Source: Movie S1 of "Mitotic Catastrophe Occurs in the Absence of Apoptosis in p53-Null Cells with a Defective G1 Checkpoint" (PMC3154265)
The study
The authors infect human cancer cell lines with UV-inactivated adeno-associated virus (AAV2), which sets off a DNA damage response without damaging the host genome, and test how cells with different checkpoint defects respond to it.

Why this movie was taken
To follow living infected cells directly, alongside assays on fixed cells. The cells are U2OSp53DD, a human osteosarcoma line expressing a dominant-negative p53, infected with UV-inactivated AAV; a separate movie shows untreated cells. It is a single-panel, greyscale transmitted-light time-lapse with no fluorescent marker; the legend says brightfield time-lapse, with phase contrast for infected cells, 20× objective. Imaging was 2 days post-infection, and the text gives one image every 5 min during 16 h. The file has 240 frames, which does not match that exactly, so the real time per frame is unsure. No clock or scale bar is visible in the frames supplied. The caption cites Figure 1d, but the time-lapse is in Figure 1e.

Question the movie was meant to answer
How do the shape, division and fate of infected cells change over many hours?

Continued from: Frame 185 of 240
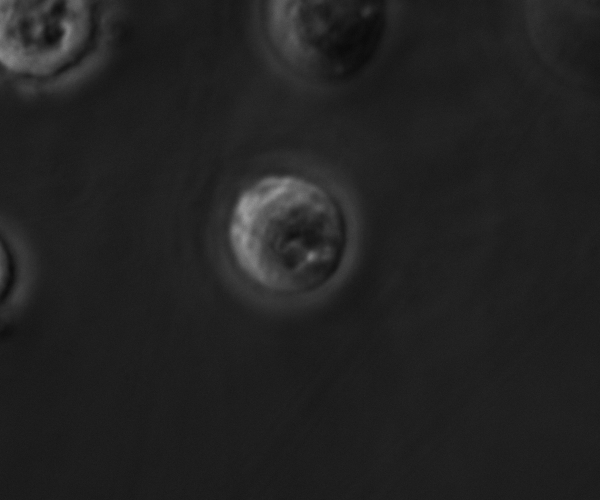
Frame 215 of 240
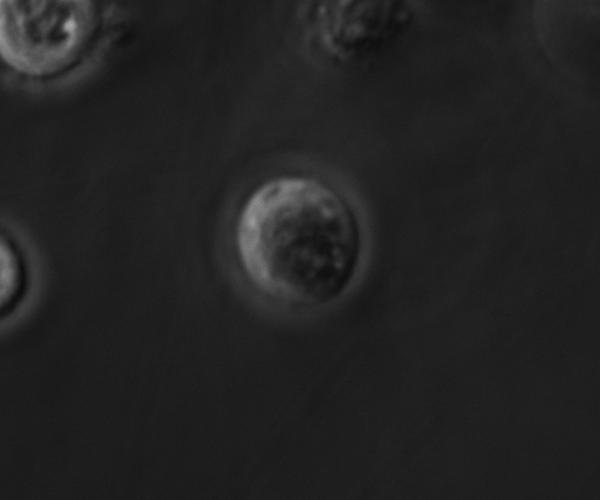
The central cell has stopped blebbing and stays a smooth ball for these 30 frames, about two to two and a half hours. Its outline grows by about 4% along one axis and 7–9% along the other, and its bright granules spread and shift only slowly, which fits a cell that can no longer power cortical contraction and is slowly taking up water as ion pumping fails. Focus could explain part of the change. It keeps its sharp edge and halo, so gross rupture has not occurred, and a quiet but living arrested cell is not excluded. It has neither divided nor re-spread some 11–14 hours after rounding.

The upper neighbour changes more, and ends abruptly. Its pale side fades slowly throughout and its margin roughens from about frame 200; then between 211 and 212, within one interval, the pale cytoplasm and smooth rim vanish, leaving a dark, granular, ragged mass that hardly changes to 215. A loss this sudden, while the central cell keeps its contrast, is best explained by membrane rupture and escape of cytoplasm, as in secondary necrosis. Its earlier calm, which I contrasted with the central cell, was therefore probably not a sign of health.

The upper left cell keeps a smooth, round body but blebs repeatedly from one flank, with a knob that swells and shrinks (204, 210, 213), so its cortex is still contractile.

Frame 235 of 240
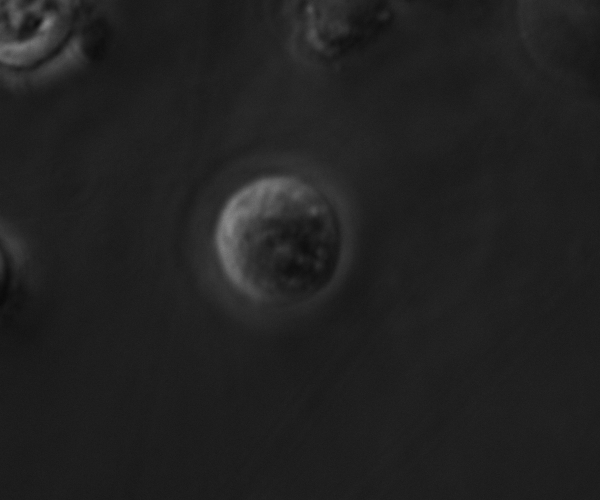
The central cell stays inert, making no blebs, furrow or new attachments over these 20 frames (roughly 80–100 min). It becomes slightly rounder, widening by about 4% with little gain in height, while its granules mostly keep their places. This extends the slow-swelling reading: without contraction to shape it, the body probably relaxes toward a sphere as water enters. The pale-to-dark contrast inside and along one margin softens, which could mean dilution of the cytoplasm or a small focus change. Its continuous edge and remaining halo show that it has not burst. Its displacement is shared by its neighbours, so it is not migration.

The upper neighbour stays dark and ragged and does not regain its rim, so rupture looks likelier than temporary blebbing. The cell at the upper left corner goes on pushing out and withdrawing a dark, ring-like knob on its flank, so it is still blebbing. The left-hand cell, a smooth ball until now, changes too: from about frame 230 dark, ragged material spreads over its margin and by 235 its sharp rim is largely hidden. This could be the start of blebbing or of breakdown.

Some 12–15 hours after rounding, the central cell remains undivided; death after failed mitosis fits best, but without a viability marker it is not proved.

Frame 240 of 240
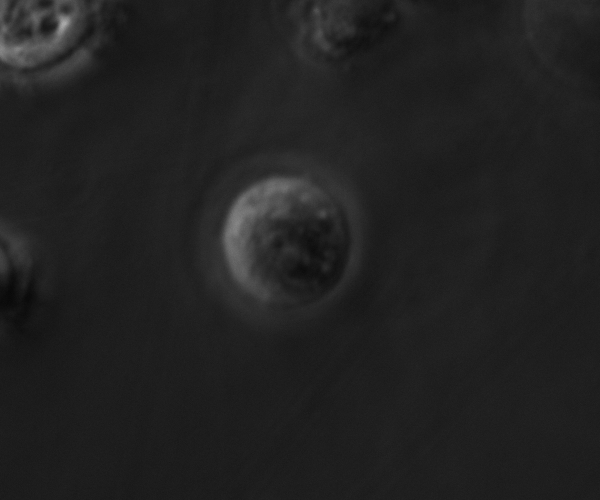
The central cell ends the movie as an inert, undivided sphere, some 13–16 hours after it rounded. Over these five intervals its granules keep their arrangement, its edge and halo stay intact, and its small displacement is shared by its neighbours. Any further widening is too slight to separate from focus, so continued swelling is not established here.

The upper left cell, by contrast, is still active. The knob on its flank divides into lobes, broadens and becomes ragged from frame to frame while the dark bodies inside rearrange, which supports blebbing driven by working actomyosin. Its main body stays round and in place, so it does not repeat the central cell's whole-body rocking. The left-hand cell now carries broad, dark, changing lobes over its margin, so it is no longer calm and is probably blebbing. The upper neighbour remains ragged and without a rim.

The central cell's sequence of rounding, prolonged failure to divide, violent blebbing and stillness best fits escape from G2 into a lethal mitosis, with p53 unable to sustain the arrest. Without chromatin or viability markers, mitosis and death remain inferred, and the role of AAV depends on the untreated control.

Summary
UV-inactivated AAV2 DNA is known to activate ATR–Chk1 signalling, which restrains CDK1 and holds cells in G2; p53 normally sustains that hold, but dominant-negative p53 blocks it here. The central U2OS cell begins spread and migrating, with working adhesions and actomyosin. It collapses from a long spindle to an oval within one interval (frames 48–49) and is round by 53 (3–4.5 h, taking 4–5 min per frame), probably entering mitosis. It then stays round without dividing, quietly until frame 83, when its surface motion about doubles. From about 94 to 134 it rocks end to end with a cycle of two to three frames (about 10–13 min); later, local blebs at changing sites take over. This requires energy and an intact membrane. Motion falls away between about 170 and 178, and the cell ends as an inert sphere that widens by about 9% from 185 to 240, at 16–20 h. The upper neighbour rounds too, then loses its pale cytoplasm and rim between 211 and 212, probably by rupture. The upper left cell blebs from about 178 and the left-hand cell turns ragged from about 230. Mitotic arrest followed by death fits best, although neither chromosomes nor viability was marked.

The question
Partly answered. The central cell's shape changes are clear: spread (to frame 48), round and quiet (53–82), deforming (83–175), then still (180–240). It never completes division; the furrow-like waists at 99, 106, 111 and 158 all disappear. In the untreated movie one cell furrows six or seven frames after rounding, and its two daughters spread again, which is what the infected cell fails to do. A second untreated cell, however, rounds near frame 24–28 and stays small, round and undivided to the end, so this outcome cannot be ascribed to AAV from single cells. That film's optics differ and its frame interval may too. The fate is less certain. Loss of furrow regulators such as ECT2, anillin or septins causes violent blebbing and spindle rocking at mitotic exit in other cells (PMC4444126). Apoptotic ROCK1 cleavage also drives forceful blebbing (PMC8087448), but U2OS cells lacking p53 died without apoptotic blebbing after another DNA-damaging drug (PMC9882237). That leans toward disordered mitotic exit without excluding apoptosis, and a quiet living cell is not excluded at the end. The upper neighbour's sudden loss of its rim is stronger evidence of death.

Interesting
1. The central cell rocks rhythmically: its contents shuttle between ends every two to three frames for some forty frames, and whichever end empties becomes rough (119–121). Unbalanced cortical tension with delayed repair could drive this and crumple spare membrane. I am confident of the motion, less of the period, which lies close to the sampling limit, and least of the cause. Imaging myosin II, actin and chromosomes every few seconds, with ROCK or caspase inhibitors, would separate mitotic cortical instability from apoptotic blebbing.

2. The central cell stops within about eight frames (170–178), then widens slowly without bursting. ATP loss with water entry is plausible; confidence is high for the stop, moderate for the swelling, which focus may exaggerate, and low for the cause. An ATP sensor, volume imaging and propidium iodide would test it.

3. Neighbours also round, but end differently: the upper one stays calm and ruptures within one frame, the upper left one blebs from a single flank for over sixty frames, and the left-hand one becomes ragged only at the end. Timing of mitotic entry or differing death pathways could explain this, as could shared culture or light stress. Confidence is low. Histone-labelled cells, caspase reporters and equally illuminated, uninfected controls would distinguish these.

